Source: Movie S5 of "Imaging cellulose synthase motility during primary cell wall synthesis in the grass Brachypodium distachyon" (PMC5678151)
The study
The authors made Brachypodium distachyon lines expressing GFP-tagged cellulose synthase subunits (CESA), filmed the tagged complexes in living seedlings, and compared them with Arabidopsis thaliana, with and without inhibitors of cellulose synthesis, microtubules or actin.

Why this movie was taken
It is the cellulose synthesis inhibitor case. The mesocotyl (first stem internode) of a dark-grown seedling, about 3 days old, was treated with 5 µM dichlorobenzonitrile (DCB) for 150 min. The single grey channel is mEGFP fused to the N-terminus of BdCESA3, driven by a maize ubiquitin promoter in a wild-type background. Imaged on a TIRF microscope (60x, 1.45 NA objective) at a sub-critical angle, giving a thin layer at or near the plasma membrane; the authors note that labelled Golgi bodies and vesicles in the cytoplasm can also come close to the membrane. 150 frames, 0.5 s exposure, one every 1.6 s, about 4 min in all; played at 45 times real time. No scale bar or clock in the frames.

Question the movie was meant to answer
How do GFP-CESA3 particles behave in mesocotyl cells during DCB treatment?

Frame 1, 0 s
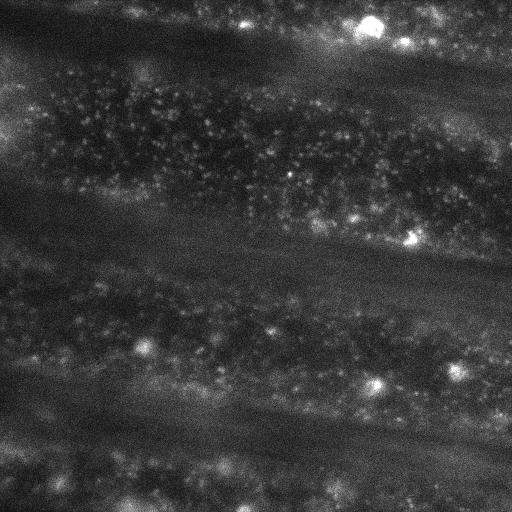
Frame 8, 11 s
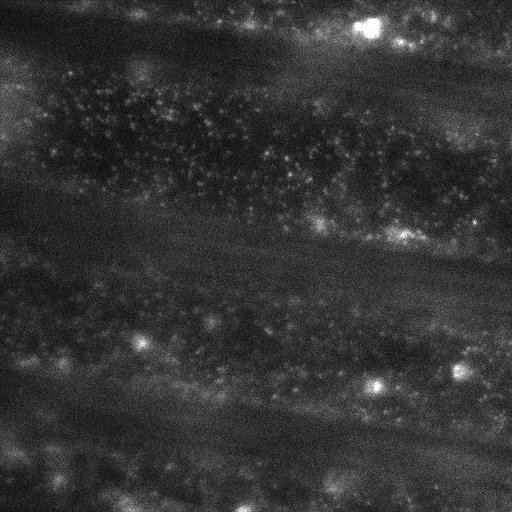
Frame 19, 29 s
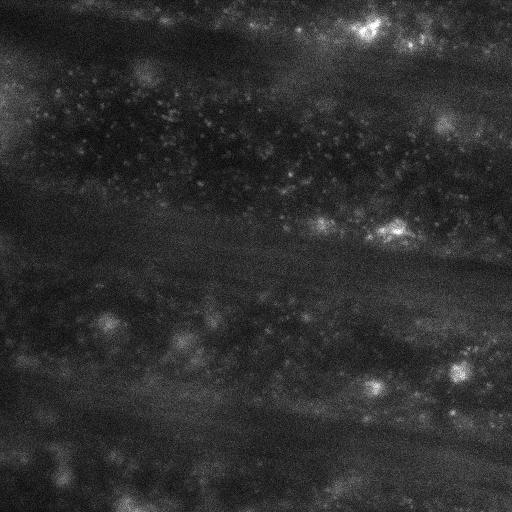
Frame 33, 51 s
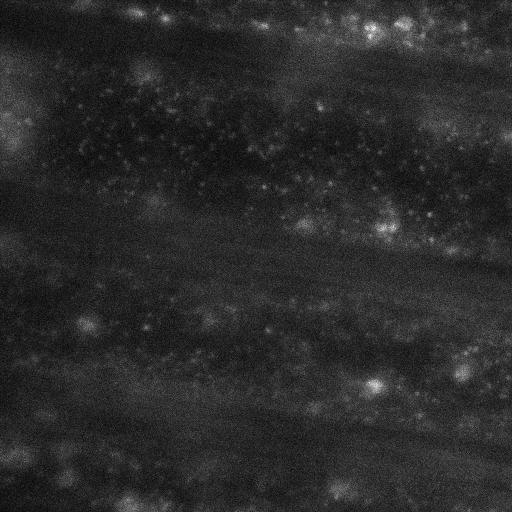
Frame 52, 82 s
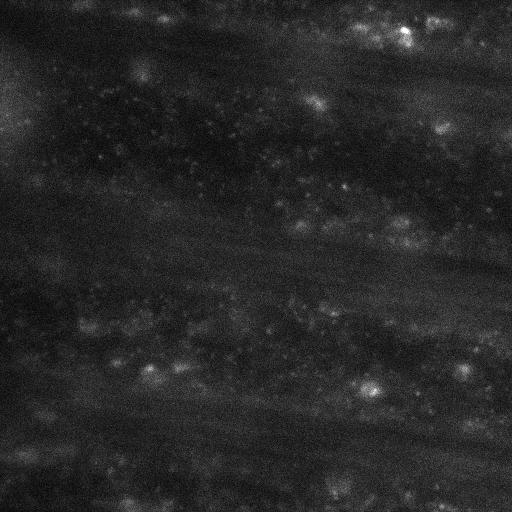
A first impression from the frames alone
A travelling CESA3 organelle is captured and then stays at one place for about 190 s. This body slides along the cell from about 10 s and stops near 37 to 40 s. In every later sheet a body of similar size sits within a small fraction of a stack diameter of that stopping point, first dim and then as a small ring or crescent, until 238 s. The notes record the run and the pause but not how long the arrest lasts. It looks like a one-way switch from transport to stable anchoring, in contrast to the stack in the neighbouring cell that runs and then reverses. Plant Golgi are known to stop and go, and the ER and cortical sites are known to hold them. That this stack was captured at a specific site is inference.

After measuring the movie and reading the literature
A Golgi-like body moves, then parks for minutes
In one drug-treated grass seedling cell, a Golgi-like body carrying cellulose synthase sat still, slid about 4 micrometres in half a minute, then stayed put for the remaining 200 seconds; this looks like ordinary stop-and-go movement, and neither a special holding site nor an effect of the drug has been shown.

What cannot be tested comes first. This is one body in one cell, with one fluorescent channel; nothing here identifies the organelle independently, the motor, or what holds it, and no proper DCB-versus-control dwell comparison is possible.

The observation itself is sound. Every frame was inspected. The body is parked at first, starts sliding at about 10 s, covers 4.0 um at up to 0.19 um/s, and stops by about 37 s. It then remains within 0.44 um of its mean position until the movie ends, about 200 s later. Its displacement levels off with time, so it is confined rather than diffusing freely. It dims but never vanishes, and no other body replaces it. A linker and a kymograph agree, and drift is far too small to matter.

The 'one-way switch to stable anchoring' is only partly supported. Confined arrest is seen. One-way is not: the body was already parked for the first 10 s, so the movie shows stop-go-stop. Of 3 stacks tracked in this cell, 2 left a park and parked again. The second of these sat about 110 s, moved 1.4 um within about 18 s, and sat again to the end. The limit of this argument is that no park of about 200 s was seen to end in that cell, so unusually firm holding is not excluded.

Is it the drug? In the untreated movie one body stays within 0.63 um of its mean over f1-130, but it is an unmistakable ring only in the middle part; I count about 130 s as secure. It fades rather than runs off. It also wanders more than all 3 DCB stacks, and unfiltered automatic dwells are more numerous under DCB than in control (12 against 4 of 80 s or more). These go against a simple 'same as control', but with one control body and mixed objects in the counts they do not establish a drug effect.

The paper does not discuss stack dwell in the passages read. Its Fig. 4c,d nevertheless records the event: bright at the start position in the single frame, bright at the stop in the average. Fig. 7 was not opened; its caption concerns tracked-particle speed. The nearest opened paper, PMC10656550, describes Golgi running on actin, engaging microtubules, reversing and, by citation, pausing. Two classic papers could not be opened.

Verdict: a real, long pause of one Golgi-like body; an additional example of a known behaviour. Specific capture is undemonstrated. Dwell distributions for many stacks, with ER and microtubule markers and with and without DCB, would decide.

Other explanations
(1) Capture at a specific ER, microtubule or cortical site, beyond a generic pause: 0.08. For: confinement outlasts the movie. Against: the start was also a park, and the hopper left its first one; no site marker. (2) DCB lengthens or tightens parking: 0.1. For: MSD at lags of 32-96 s is 0.05-0.07 (runner), 0.07-0.11 (third stack) and 0.02-0.04 (hopper, second park) um2, against 0.20-0.35 in the 1 untreated body; unfiltered automatic dwells of 80 s or more are 12 in DCB and 4 in control. Against: those counts mix object types, the control has brighter membrane puncta behind the body, and it is 3 stacks of one cell against 1. (3) A different stack surfaced at the same spot: under 0.01; continuous in every frame. (4) Drift, focus or bleaching making the run and stop: under 0.01; drift is about 1-2 px against a 61 px run. Blob-to-ring change is shared by other parked bodies in the movie, so it is no evidence of docking.

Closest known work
Nearest opened: PMC10656550 (passages). Arabidopsis Golgi move on actin, engage microtubules and can reverse; it states that some Golgi pause with SmaCCs/MASCs in non-stressed cells, citing Crowell 2009 and Gutierrez 2009. Same: Golgi that run and pause. Differs: species, marker (GFP-STL2), and a focus on membrane tails; I did not find dwell times in the passages. Left as new: one approximately 200 s park in a Brachypodium mesocotyl cell under DCB. PMC5853478 (opened; passages): AtCASP tethers Golgi to ER; a candidate holder only. PMC5768717 (opened; passages): DCB and CESA particles in moss; Golgi arrest not covered in the passages read. Not opened: Crowell et al. 2009 (tried as PMC2685615, an id from memory, so possibly wrong) and Nebenfuhr et al. 1999 (PMC59480); checks. Their titles, 'Pausing of Golgi bodies on microtubules...' and 'Stop-and-go movements of plant Golgi stacks...', appear in reference lists read; their pause durations are unchecked.

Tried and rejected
Identity swap in the dim period: rejected. Automatic dwell counts: dwells of 80 s or more, 12 DCB, 4 control, 16 oryzalin, 21 latrunculin; of 150 s or more, 4, 1, 1, 4. Not used as a stack comparison, because the long dwellers viewed in S4 and S6 were membrane puncta, wall-margin signal or a fixed spot outside the cells, and 1 of 3 viewed in S1 was wall-margin signal. The DCB-over-control direction is reported as evidence against my reading. The 'parkedtop' track in a check began on the wrong object and jumped, so its numbers are ignored. Ring formation as docking: rejected, as other parked bodies do it too. Bright-arc rotation was seen by eye only and is not claimed.

